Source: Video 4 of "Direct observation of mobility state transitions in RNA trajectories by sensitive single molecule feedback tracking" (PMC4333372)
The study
The authors track single fluorescent particles in 3D with a light sheet microscope. A cylindrical lens makes spot shape depend on depth; software reads this shape in each frame and moves the sample stage to keep one chosen particle near focus.

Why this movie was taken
To apply the method to BR2.1 mRNA particles in the nucleoplasm of living Chironomus tentans salivary gland cells. Microinjected antisense oligonucleotides carrying red Atto647N dyes (apparently three per oligonucleotide here) label the particles. Top: raw image (grey; stated field 30.72 µm wide) with a square overlaid by the tracking; its colours are not explained. Right: bar marking axial position z, in µm. Bottom: 3D trajectory plot, axes in µm; a dashed outline marks a z level. The printed number appears to be time in ms (73078 to 89297, about 16 s); movie frames are about 40 ms apart.

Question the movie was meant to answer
How does a single mRNA particle move in three dimensions within the nucleoplasm, and how well can feedback tracking follow it?

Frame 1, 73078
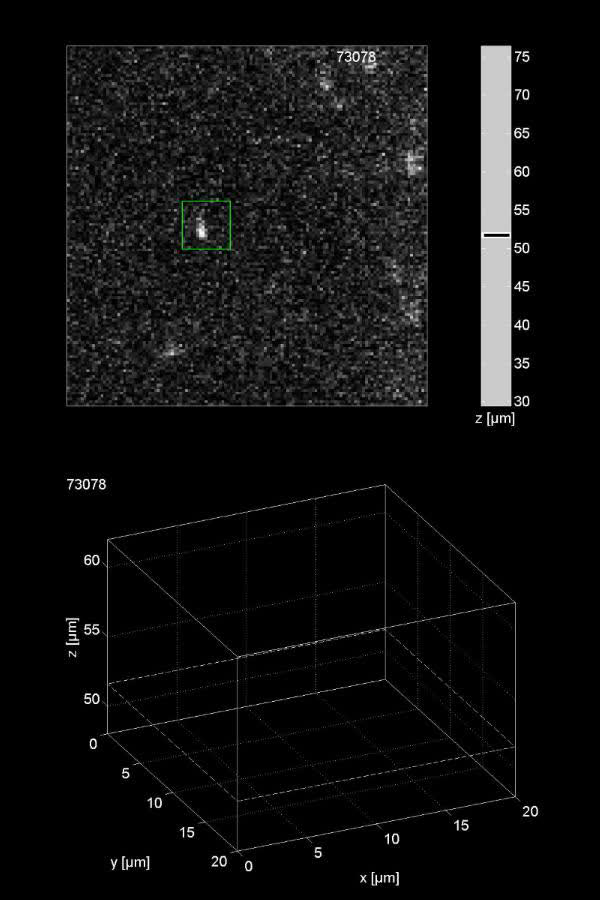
A salivary gland cell of a *Chironomus* larva makes huge amounts of secretory protein. In its giant nucleus, the Balbiani ring genes on the polytene chromosomes are transcribed into mRNAs tens of kilobases long. Other work shows that each transcript is packaged with proteins into a granule about 50 nm across, released into the nucleoplasm, and remodelled as it passes through a nuclear pore. No motor is known to carry these particles to the pores; they diffuse, occasionally touching interchromatin fibres [PMC5501912]. The BR2.1 sequence is repetitive, so one mRNA can bind many Atto647N oligonucleotides and stand out from unbound probe. The experiment asks how one such particle explores this volume in depth as well as sideways.

Here one labelled particle, probably a single BR2.1 mRNP, lies in the dim nucleoplasm inside the tracking square, with z near 52 µm and no path drawn yet. Its spot is stretched along one axis, while a fainter particle a good 10 µm away is stretched roughly crosswise; through the cylindrical lens, this suggests they lie on opposite sides of focus. Nothing here marks the nuclear borders, but a reconstruction from the same study (its Video 5) places a polytene chromosome beyond the particle on the near side and the nuclear envelope across the far side. The hazier signals along the far side lie at or outside that envelope, so they are probably cytoplasmic rather than nucleoplasmic mRNPs.

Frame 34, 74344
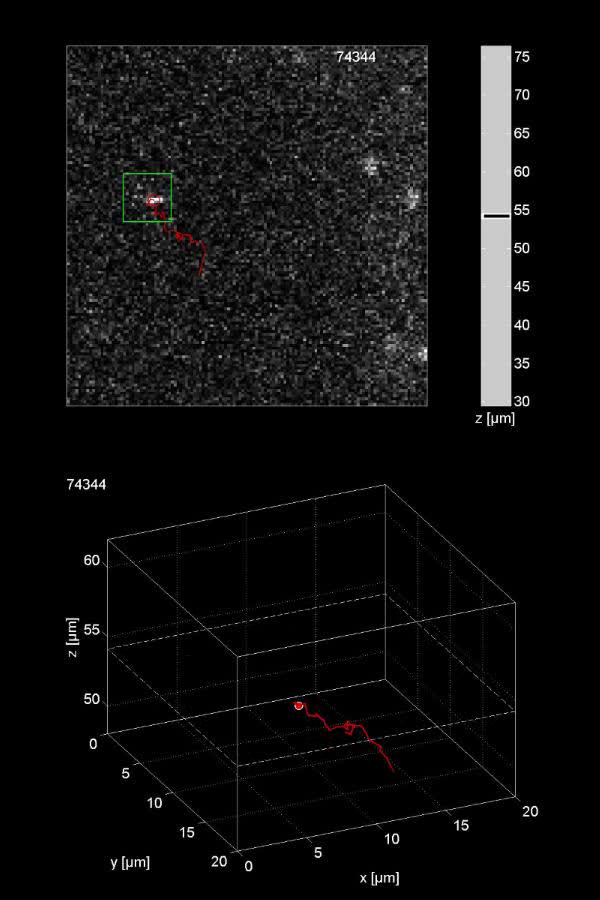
The labelled mRNP is roaming quickly through open nucleoplasm, although part of the drawn run is doubtful. Its spot faded and was missed by the tracking square from 73453 to 73500, probably by leaving focus. The path then begins with an almost straight leg of about 3 µm in under 0.1 s, starting where no spot can be seen, whereas the faint spots just before and just after the gap lie within about 0.5 µm of each other. That leg is therefore probably a mislocalisation, and the particle is probably the one first selected. From 73531 to 74344 it does travel about 5.5 µm sideways, while z rises from about 51.5 to 54 µm.

Between 73656 and 73891 it made only about 1 µm of headway, tangling on itself, then covered roughly 3.5 µm in the next 450 ms. Other work gives the faster BR mRNPs a diffusion coefficient near 2 µm²/s [PMC2909143], which typically carries a particle about 2.5 µm in this time. The run is long for that, but one such run cannot establish directed transport, and the tangle could be chance or a brief contact with nuclear material. Its spot is now stretched crosswise to its starting shape, consistent with the other side of focus. Other particles brighten and vanish, probably by crossing the thin imaged layer, which itself shifted with the stage.

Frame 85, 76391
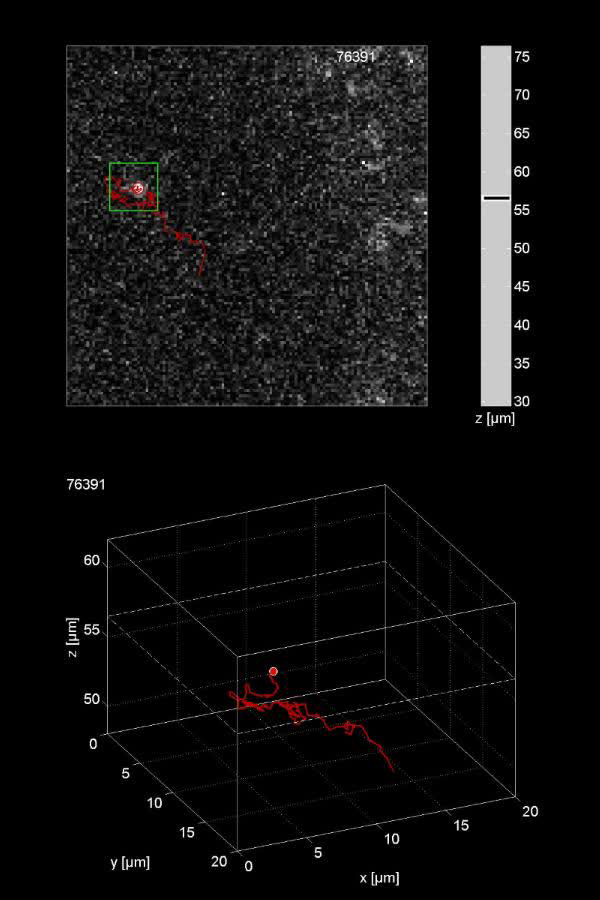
The mRNP now searches locally instead of travelling on, as expected of a diffusing particle with no fixed heading. For roughly 0.7 s it doubled back within about 1.5 µm, then moved a few micrometres farther from its starting point by 75703, and afterwards turned back. Its net sideways gain over 2 s is only about 1.5 µm, against about 5.5 µm in the previous 0.8 s, which weakens any case for directed transport.

Its depth changed little at first, then z climbed from about 54.5 to 56.5 µm within 0.7 s, a move a flat recording would largely miss. The compact cluster might reflect transient contact or crowding by nuclear material, but chance reversals suffice, and the particle was never clearly held still.

The spot is now rounder, consistent with feedback keeping it near focus. Another bright particle appeared at 75016 and was gone by 75703, probably crossing the imaged layer, while signals on the far side changed as that layer shifted.

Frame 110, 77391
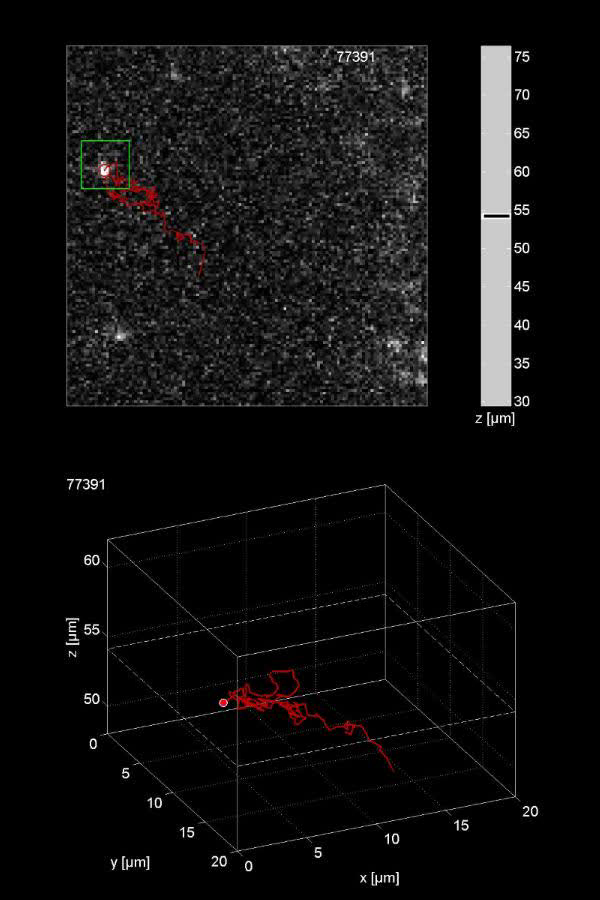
The mRNP gives up its climb, drops back through territory it has already explored and then moves onto new ground, as expected of a random walk. In the first 160 ms it fell from about 56.5 to 55 µm in z while moving nearly 2 µm back toward its start. It then reversed and travelled almost 5 µm outward by 77391, ending farther from its origin than before.

Between 76875 and 77234 it gained only about 1 µm, then about 1.4 µm in the next 160 ms. It re-entered the earlier cluster and left, which argues against stable trapping there, though brief contacts remain possible. In depth the path forms an open loop, where a flat view shows overlapping lines.

The spot dimmed during the fast drop and then recovered, probably as feedback caught up. A distant particle appeared near z 54.3 µm, vanished near 55 and reappeared near 54.2, so its blinking probably reflects the shifting imaged layer.

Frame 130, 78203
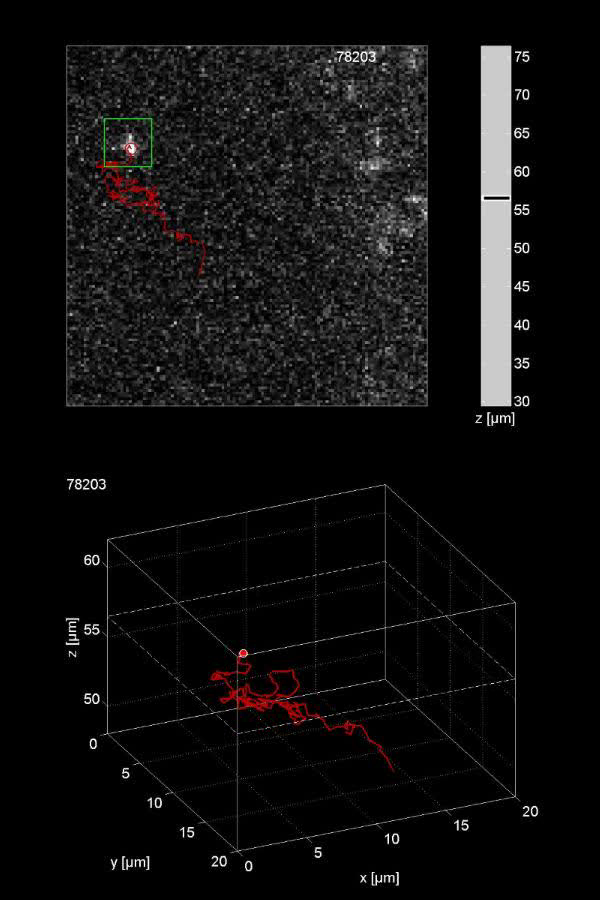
The mRNP climbs again into new nucleoplasm, with pace and heading changing as in a random walk. Over 0.8 s it shifts almost 3 µm sideways and rises from about 54 to 56.5 µm in z, yet its sideways distance from its starting point barely changes. In the study's own reconstruction this stretch runs close beside a polytene chromosome, unlabelled here, so the particle is now moving along a real obstacle.

It doubles back by about 1 µm, and most of the ascent then comes in roughly 160 ms, between 77516 and 77672. For the next 250 ms it stays within about 1 µm, before moving about 2 µm sideways by 78078 and another micrometre across that heading by 78203. The short lull could be a brief contact, but chance reversals suffice.

Once the layer is near 56 µm, hazy signals along the far side keep almost the same positions for half a second. This makes general drift of the preparation an unlikely cause of the particle's motion. They are fixed, but they lie beyond the reconstructed nuclear envelope, so they are probably cytoplasmic material rather than mRNPs held on nuclear structures.

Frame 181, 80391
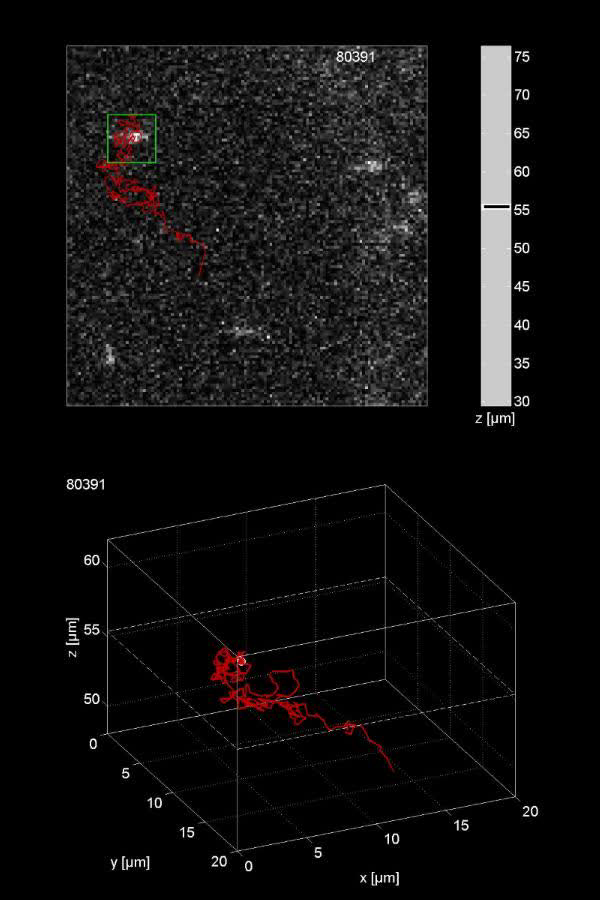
The mRNP has stopped gaining ground and explores one small pocket of nucleoplasm without being held still. Over 2.2 s it ends only about 1 µm sideways from where it started, its path filling a knot roughly 3 µm across beside the earlier cluster. It first drops from about 56.5 to 54.7 µm in z within 360 ms and stays mostly near 55 µm, then from about 79.9 s swings between roughly 54.5 and 56.3 µm.

Inside the knot it still shifts about 2 µm between 78562 and 78891, and again between 79203 and 79625. Its lateral diffusion coefficient stays near 1.7 µm²/s, close to the 2 µm²/s of the fast BR fraction [PMC2909143], so binding is unlikely. The study's reconstruction places this pocket against a polytene chromosome, which must block the particle on one side, but a free random walk at this pace lingers as long by chance.

One far-side signal keeps its position within a few tenths of a micrometre throughout, strengthening the case that it is anchored and the preparation is not drifting. Other particles appear nearer the opposite side, probably entering the layer. The tracked spot nearly fades at 80016, brightens again, and is missed by the square at 80359 before recovering close by at 80391, so a swap is unlikely but cannot be fully excluded.

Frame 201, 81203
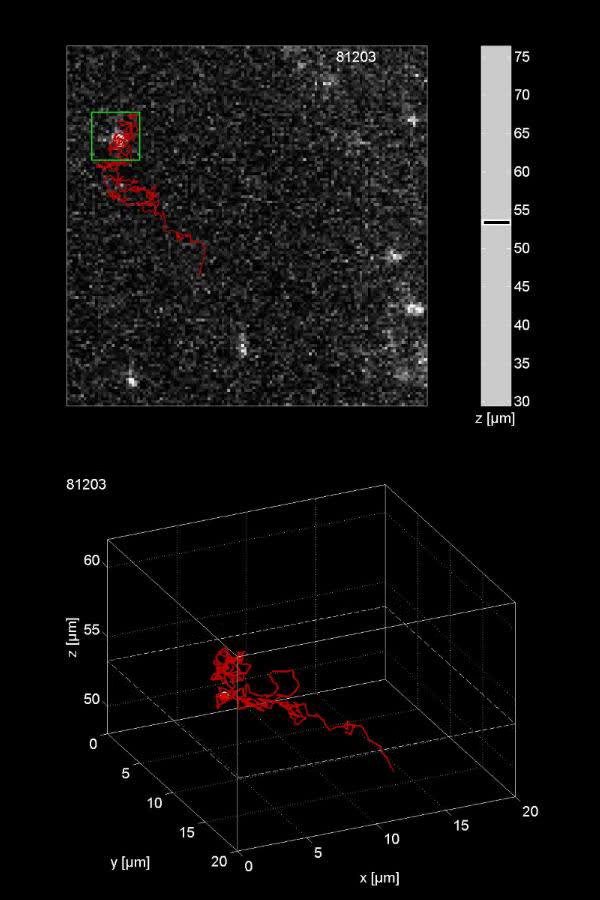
The mRNP leaves its pocket through depth rather than sideways, so the knot was not a closed cage. Between 80391 and 80922 z falls from about 55.4 to 53.4 µm, rises to about 54 µm at 81078 and then falls again. Net sideways movement is only about 1.3 µm. From above, the new path mostly overlies the knot; in 3D it lies below it. The particle also jumps about 1.7 µm sideways between 80672 and 80797, again consistent with a random walk.

Its signal was lost at 80516, when the tracking square changed state as it did near the start. It was picked up again by 80672, deeper but close by, so a swap remains possible.

Two far-side signals keep their positions within about 0.3 µm at 80797, 80922 and 81203, but are missing or faint at 81078, when the layer is higher. That fits objects anchored near z 53.5 µm. In contrast, a lone particle far from the track (if it is the same one throughout) shifts about 1.5 µm and changes shape independently of stage height, suggesting another mobile mRNP.

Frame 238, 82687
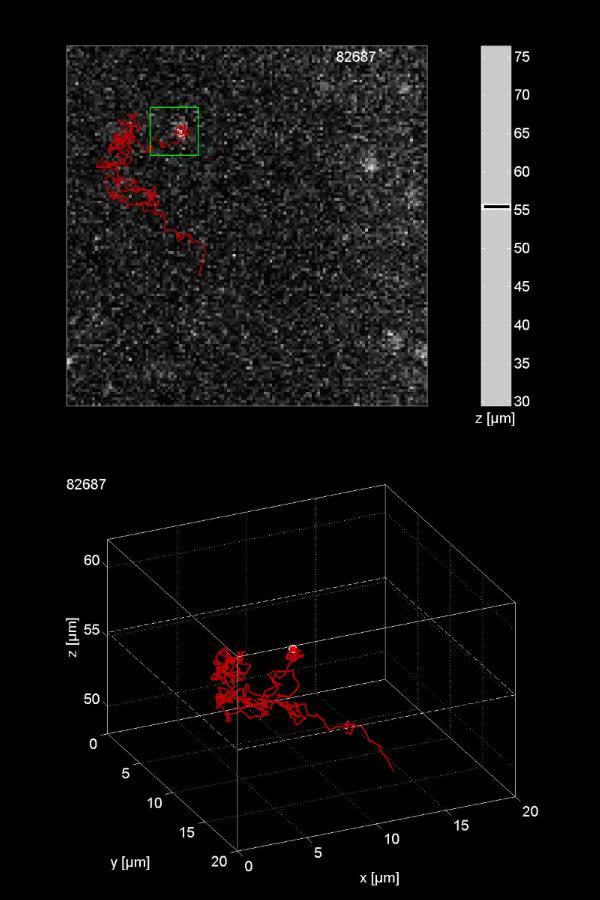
The mRNP leaves the neighbourhood it had explored for about 3 s and crosses into fresh nucleoplasm, so nothing there held it permanently. In the study's reconstruction this takes it away from the polytene chromosome, from about a micrometre to some 5 µm clear of it. Until 81672 it gained less than 1 µm sideways while sinking from about 53.4 to 52 µm in z. It then covered about 2 µm sideways at nearly constant depth by 81922, and more than 2 µm while rising to about 55.5 µm by 82203. Afterwards it wandered within about 1.5 µm, forming a small new knot. Such bursts between local searches fit diffusion without a motor. Its spot was very faint around 81516 to 81594 and weak again at 81922, just before the steep climb, so a swap remains possible.

Two far-side signals held their positions until 81922, one fading, and were lost when the layer rose; others then appeared near 55 µm, also fixed. This supports anchored objects at different depths, on the cytoplasmic side of the envelope. Meanwhile, a distant particle moved about 3 µm between 81203 and 81922 on a different heading, if it is the same one, since two lay side by side from 81797 to 81875. That independence argues against bulk flow carrying both particles.

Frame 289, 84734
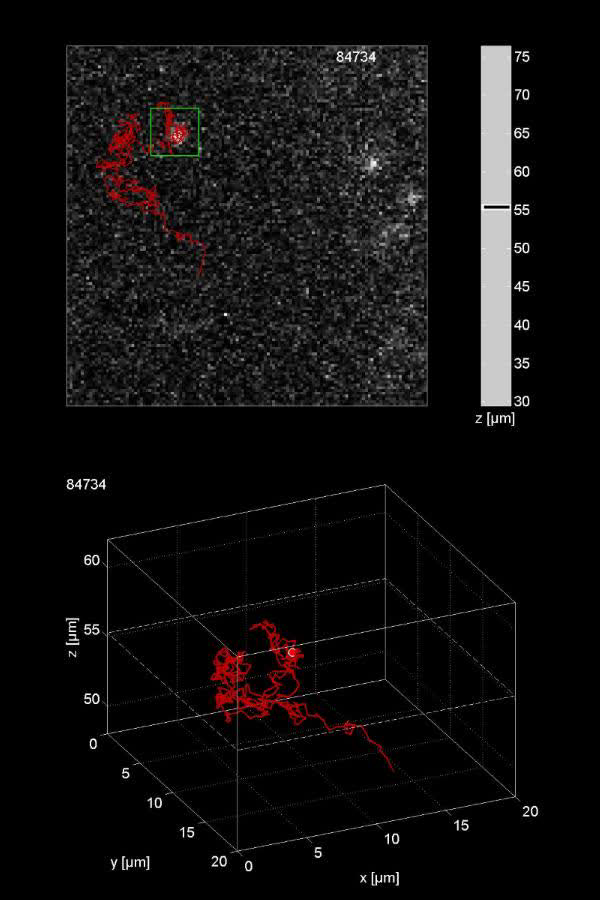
The mRNP keeps searching around its newest pocket and ends almost where it began, though it was moving throughout. From 82687 to 83047 it travels about 2 µm sideways and sinks from about 55.4 to 54.6 µm in z. It returns, then moves nearly 3 µm to a new high point near 56.4 µm by 84047, before coming back to within about 0.4 µm of its start. Tight binding is therefore unlikely. These steps correspond to a lateral diffusion coefficient near 2 µm²/s, matching the 2.0 µm²/s reported for the fastest fraction of BR mRNPs in this nucleus [PMC2909143]. So close a return could reflect loose confinement, but one interval cannot show it.

The spot dims after about 84.4 s but is never missed by the tracking square, so a swap is less of a concern here.

A far-side signal fades when the layer drops to 54.6 or rises to 56.4 µm, and reappears each time in almost the same place near 55 µm. This strengthens the case for anchoring. Another distant particle shifts between views, so it is probably mobile.

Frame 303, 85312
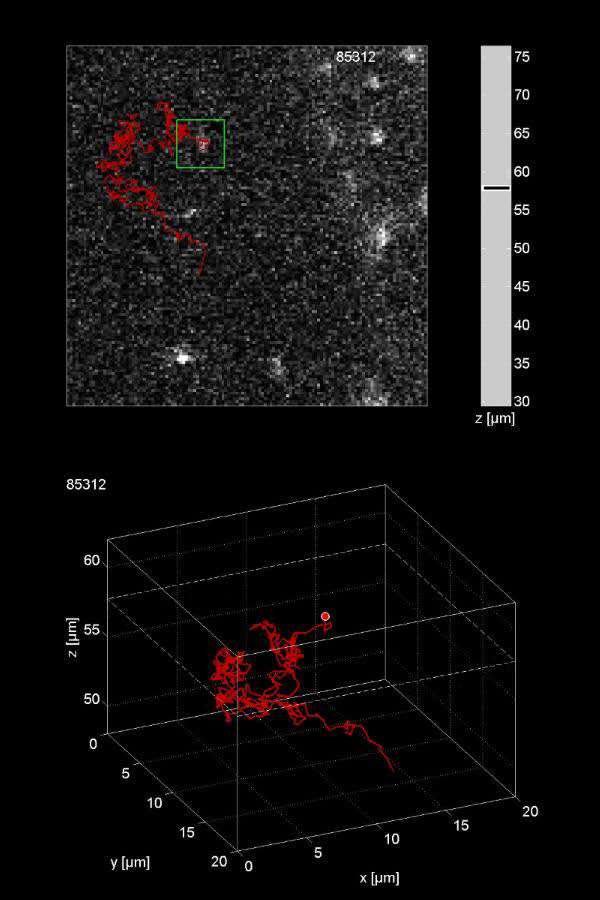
The mRNP breaks out of its newest pocket, sideways first and then in depth, so that pocket did not hold it either. Until 85125 it stays within about 1 µm sideways while z wavers between 55.4 and 56.5 µm. It then shifts nearly 2 µm by 85234 and gains about another micrometre in z by 85312, reaching about 58 µm, the highest nucleoplasm it has explored. A 2 µm step in 110 ms is large for the diffusion coefficient estimated earlier, but expected occasionally in a long track, so no motor is needed. The spot was weak at 85031 and 85125 before brightening after the jump, so a swap remains possible.

The familiar far-side signal disappears by about 56.5 µm, while others appear in higher layers. Two of these, and one on the near side, keep their places between 85234 and 85312, too briefly to call anchored. A particle near the early track moves by several tenths of a micrometre, probably another mobile mRNP.

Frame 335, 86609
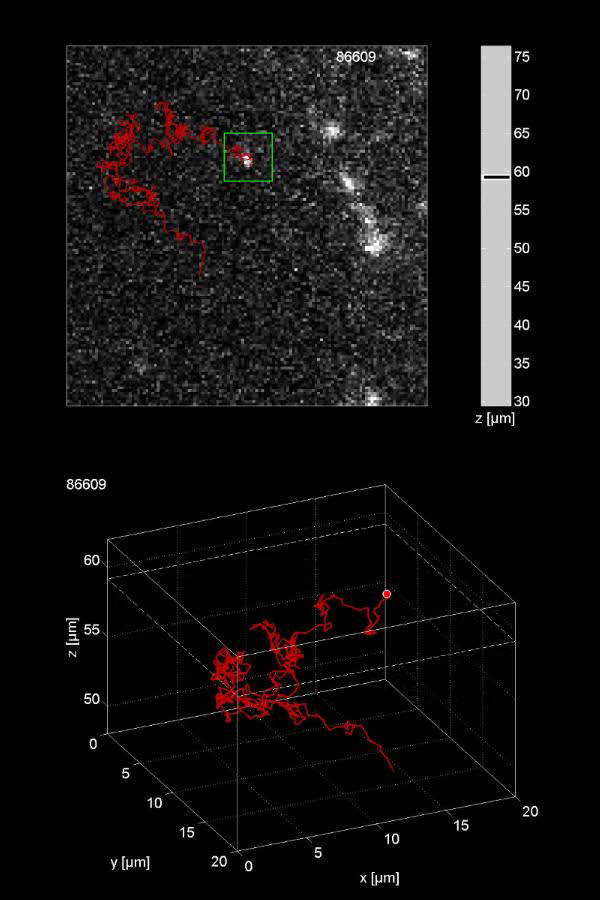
The mRNP keeps moving into unexplored nucleoplasm, about 4 µm sideways in 1.3 s and up to a new high near 59.3 µm, but in uneven steps rather than one steady run. Until 85969 it wanders within about 2 µm while z wavers from 58 to nearly 59 µm. It then shifts almost 2 µm sideways and drops to about 57 µm by 86156, lingers there after dipping near 56 µm, and climbs about 2 µm between 86406 and 86609. The lateral diffusion coefficient stays near 2 µm²/s, in line with the earlier estimate, so no motor is needed, although the study's reconstruction shows these steps leading away from the chromosome and toward the nuclear envelope. The spot is visible at each sampled moment, making a swap less likely.

A far-side row of signals, about 10 µm long with its neighbours, fades when the layer drops to 57 µm and returns in the same place at 59.3 µm. It is probably anchored, but it runs parallel to the reconstructed envelope and about 3 µm outside it, so it is more likely perinuclear cytoplasmic material, perhaps mRNA on the secretory endoplasmic reticulum, than part of a chromosome. Two near-side particles vanish by 85516 after barely any layer shift, so they were probably mobile.

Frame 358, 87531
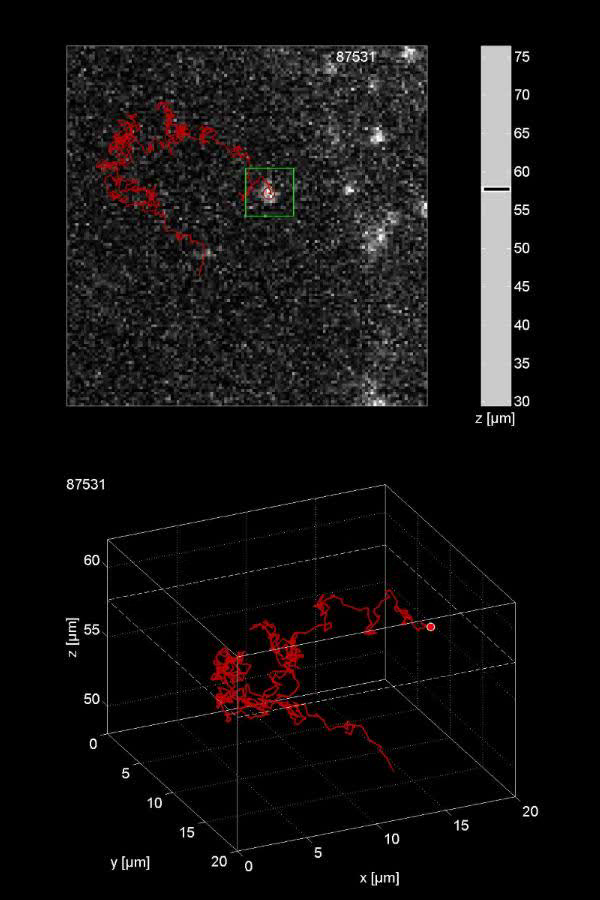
The mRNP explores nucleoplasm that is new to it, heading one way, reversing and then turning aside, as a random walk would. It covers about 3 µm sideways in the first 310 ms, slows to about 0.7 µm by 87094, doubles back about 1.5 µm by 87203, then moves off at an angle. It ends only about 3.3 µm from where it began. It also gives up its climb, with z wavering between 59.3 and 58.6 µm before dropping to about 57.3 and recovering slightly to 57.7 µm. The sampled steps give a lateral diffusion coefficient near 2.7 µm²/s, within the earlier range, and the spot stays visible throughout.

The far-side row holds its position within about 0.3 µm while the layer stays above 58.5 µm, then breaks into weaker patches below 58 µm, supporting a structure anchored in depth. The mRNP stays roughly 7 µm or more away, so direct contact with this row cannot explain its reversals; unlabelled obstacles remain possible.

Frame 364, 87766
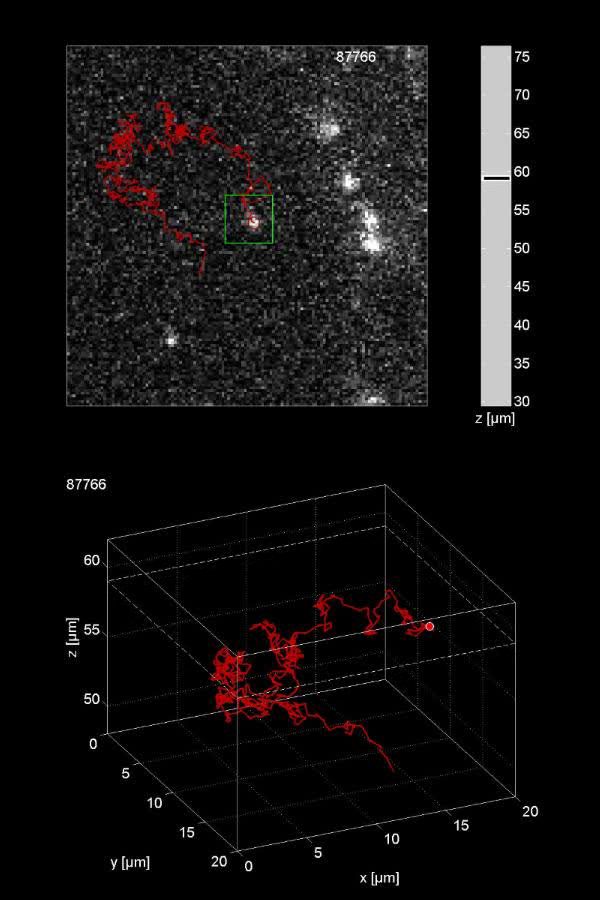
The mRNP reverses abruptly toward nucleoplasm it has just crossed, then turns away and climbs, again behaving like a random walker. It jumps about 1.5 µm sideways within 47 ms, makes another step of under 1 µm, barely shifts sideways until 87656, and then drifts about 1.5 µm at an angle. By 87766 it lies nearly 3 µm sideways from where it started, with z up from about 57.7 to 59.1 µm. In the 3D plot it seems almost stationary only because the sideways move and the rise cancel in that projection. The first jump is large for a diffusion coefficient of 2 to 3 µm²/s, but one or two like it are expected in a track this long. The spot stays visible, so a swap is unlikely.

As the layer rises, the blurred far-side patch sharpens into the familiar row of spots, about 10 µm from the mRNP, further supporting an anchored structure. A compact particle elsewhere appears by 87766, almost without a layer shift, so another mRNP has probably diffused into view.

